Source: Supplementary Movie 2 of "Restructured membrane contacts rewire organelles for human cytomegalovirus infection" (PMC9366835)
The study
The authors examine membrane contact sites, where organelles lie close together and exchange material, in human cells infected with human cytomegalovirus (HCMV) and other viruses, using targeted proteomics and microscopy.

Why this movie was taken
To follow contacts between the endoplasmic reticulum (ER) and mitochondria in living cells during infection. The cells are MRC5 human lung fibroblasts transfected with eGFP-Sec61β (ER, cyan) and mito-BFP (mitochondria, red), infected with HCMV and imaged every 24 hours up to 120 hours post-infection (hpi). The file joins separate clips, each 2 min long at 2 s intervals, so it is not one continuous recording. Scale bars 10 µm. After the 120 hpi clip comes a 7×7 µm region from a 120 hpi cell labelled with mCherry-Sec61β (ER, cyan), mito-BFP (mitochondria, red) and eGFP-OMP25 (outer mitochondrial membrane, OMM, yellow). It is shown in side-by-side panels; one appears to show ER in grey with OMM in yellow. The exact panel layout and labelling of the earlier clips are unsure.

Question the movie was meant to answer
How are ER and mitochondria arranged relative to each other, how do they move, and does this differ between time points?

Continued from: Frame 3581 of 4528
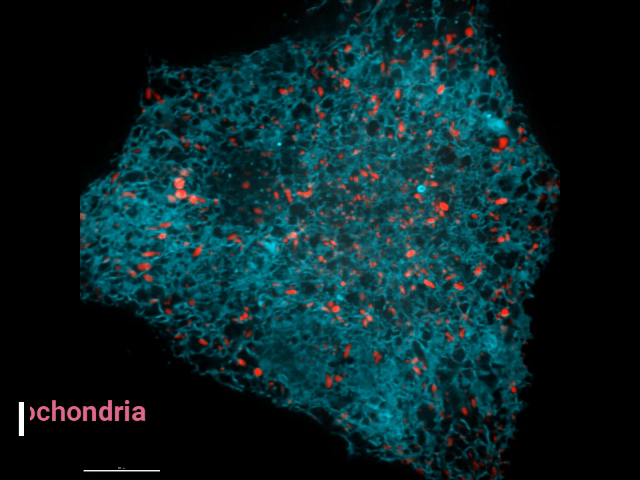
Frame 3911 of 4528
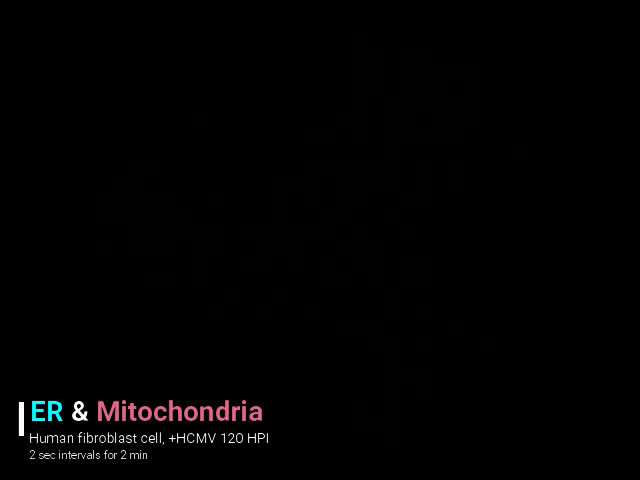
At 120 hpi, as the caption now confirms, the fibroblast's mitochondria remain separate, and some stay parked while others reshuffle. Three rounded mitochondria stay clustered, rotating slightly around one another, and a round one at the flank beside the nucleus barely moves. Small fragments in the central cytoplasm change neighbours, and no network re-forms. ER tethers could hold the stationary ones, but their large size or lost motor attachment could too.

The nucleus emerges as a large, ER-poor, apparently lobed oval near the lower flank, clearest midway and hazier later. This fits shifting focus through the adjacent ER rather than nuclear growth. A smooth, hazy patch appears along the opposite flank at the same time and then fades; it could be another thick ER layer or a second nucleus. My hazy zone near the round trio is therefore less likely to be this nucleus. It is narrowest when the nucleus is sharpest and partly returns later, so its changes probably follow focus, and whether it is the assembly compartment stays open.

ER tubules remodel throughout, while a rounded gap beside the nucleus widens early and persists, and several others about 2–3 µm across persist through the cell centre, probably around unlabelled organelles or vacuoles. The whole-cell clip has ended with individual contacts unresolved.

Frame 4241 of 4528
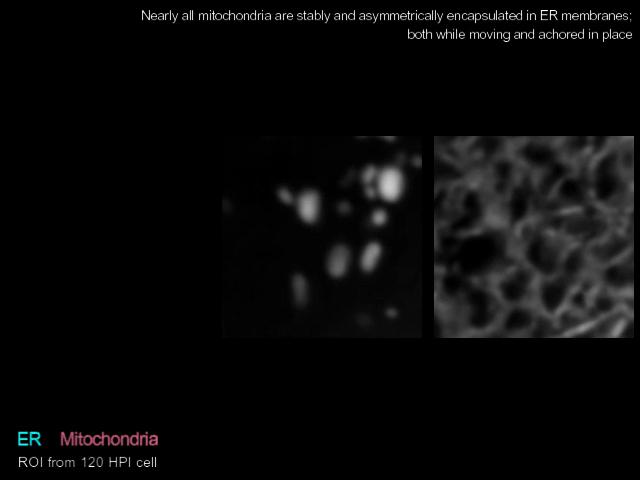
At 120 hpi, the ER forms pockets that hold both parked and travelling mitochondria in this new small region. The large bright mitochondrion and the oval with a small companion keep their neighbourhoods throughout, though the oval tilts and swings back. A mitochondrion low in the region instead reorients, then appears to travel upward within tens of seconds and settles beside a central one without visibly fusing. Motors probably move it while nearby ER gives way.

The ER opens from a dense matrix into a honeycomb, by remodelling or a focus shift, and by the end the main mitochondria match ER gaps. The central one earlier lay against one side of its pocket, which supports asymmetric encapsulation, probably through VAPB–PTPIP51 tethers. Other gaps hold no mitochondrion, including a large one that persists and changes shape, so pockets alone do not prove tethering. With only the matrix labelled, the missing outer membrane could also make contacts look looser than they are.

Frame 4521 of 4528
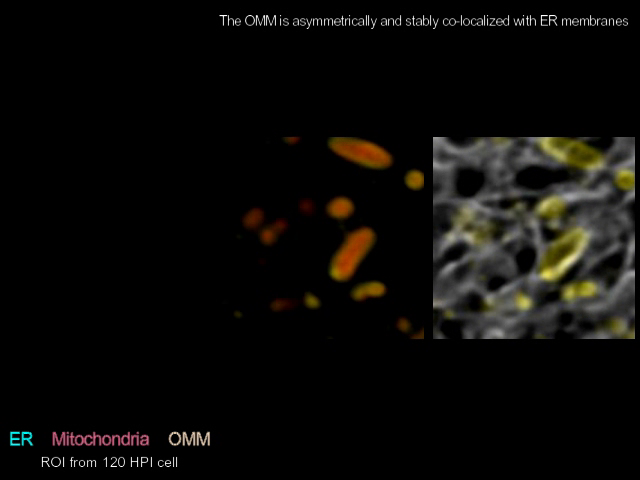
At 120 hpi, the ER follows part of the mitochondrial outer membrane closely while the rest of its mesh rearranges. In this new region, OMP25 outlines the outer membrane beyond the mito-BFP matrix, supplying the missing boundary. The central mitochondrion steepens early, then largely holds its place; from midway, Sec61β is stronger along its lower flank than its upper one, and an ER tubule runs in at its lower end. This one-sided overlap is the best evidence here for asymmetric encapsulation, probably through VAPB–PTPIP51, although motion between channel exposures could shift the labels and tethering remains unresolved.

A smaller companion, richer in OMP25 and poorer in matrix signal, first lies against that lower flank with an ER strip between the two. It then separates without fusing and settles about 1–2 µm away, while ER stays on the central mitochondrion's flank. Partners can therefore part while the ER association continues.

The overlap is not fixed everywhere: bright ER between three clustered mitochondria fades although the cluster stays, and the departed companion turns nearly horizontal as the ER patch at its end disappears. A large elongated mitochondrion enters late. The ER opens into distinct tubules, by remodelling or a focus change. Across these different cells, fragmentation and one-sided ER association become more apparent late, while mitochondrial mobility persists.

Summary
The ER forms one continuous, constantly remodelled membrane, and mitochondria move within it, probably along microtubules, while tethers can hold the two close enough to exchange lipids and calcium. The uninfected fibroblast (frames 1–701) has long, flexible mitochondria in a fine ER mesh. At 24 hpi (701–1511) mitochondria are still mostly tubular, and one whole side arm comes off as a separate fragment, probably by fission. By 48 hpi (1531–2191) they are mostly pieces about 1 µm long, and no network re-forms within any later clip (72 hpi, 2521–2871; 96 hpi, 2901–3581; 120 hpi, from 3581). Fission probably outpaces fusion, perhaps through the viral protein vMIA, which is unlabelled here. The ER stays continuous throughout. From 72 hpi, some mitochondria keep ER on one side or end, and at 96–120 hpi several sit in ER pockets. With OMP25 marking the outer membrane (4521), this one-sided overlap is clearest. Parked and travelling mitochondria coexist at every stage.

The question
The movie answers this partly. Arrangement differs clearly between the cells shown: long mitochondria cross the ER mesh before infection (1, 341) and at 24 hpi (1111), whereas separate pieces lie among ER from 48 hpi (1851), with one-sided ER at 72 hpi (2871), in pockets at 96 hpi (3551) and along OMP25 at 120 hpi (4521). ER signal over mitochondria is near chance at 24 hpi but about 50–75% of chance at 96 hpi and 60–85% at 120 hpi, which fits pockets, although wider mitochondria would also displace ER from the focal plane. Motion differs less clearly: some mitochondria hold their places for two minutes late in infection (3231, 4241), but at 96 hpi one leaves its pocket and runs about 3 µm in 6 seconds (3551), and some uninfected ones also stay put. Each stage shows different cells, with no mock-infected control at later times. Full wrapping, tethering and longer-lasting contacts remain unproven.

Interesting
Neighbouring mitochondria carry different proportions of OMP25 and mito-BFP at 120 hpi (4521): some small bodies are rich in OMP25 with little matrix signal, others the reverse. A central mitochondrion and its companion keep different proportions throughout the clip, even after parting, so a momentary channel mismatch is unlikely. Low fusion could stop contents mixing, or some bodies could be mitochondria-derived vesicles or mislocalised OMP25; size and focus also matter, so confidence is moderate. Photoactivated matrix GFP would test mixing; TOM20 and peroxisome staining would test identity.

Wide ovals appear among tiny fragments at 96 hpi (2901), and some persist for two minutes (3231). They could be swollen mitochondria or tight clusters. The size difference is fairly certain, its cause is not; electron microscopy and a membrane-potential dye would separate these.

Roughly a hundred or more fragments crowd one blunt cell end at 96 hpi (2901), but not in the 120 hpi cell. Motor delivery or local trapping could cause this. Confidence is low from one cell; kinesin inhibition and surveying many cells would test it.

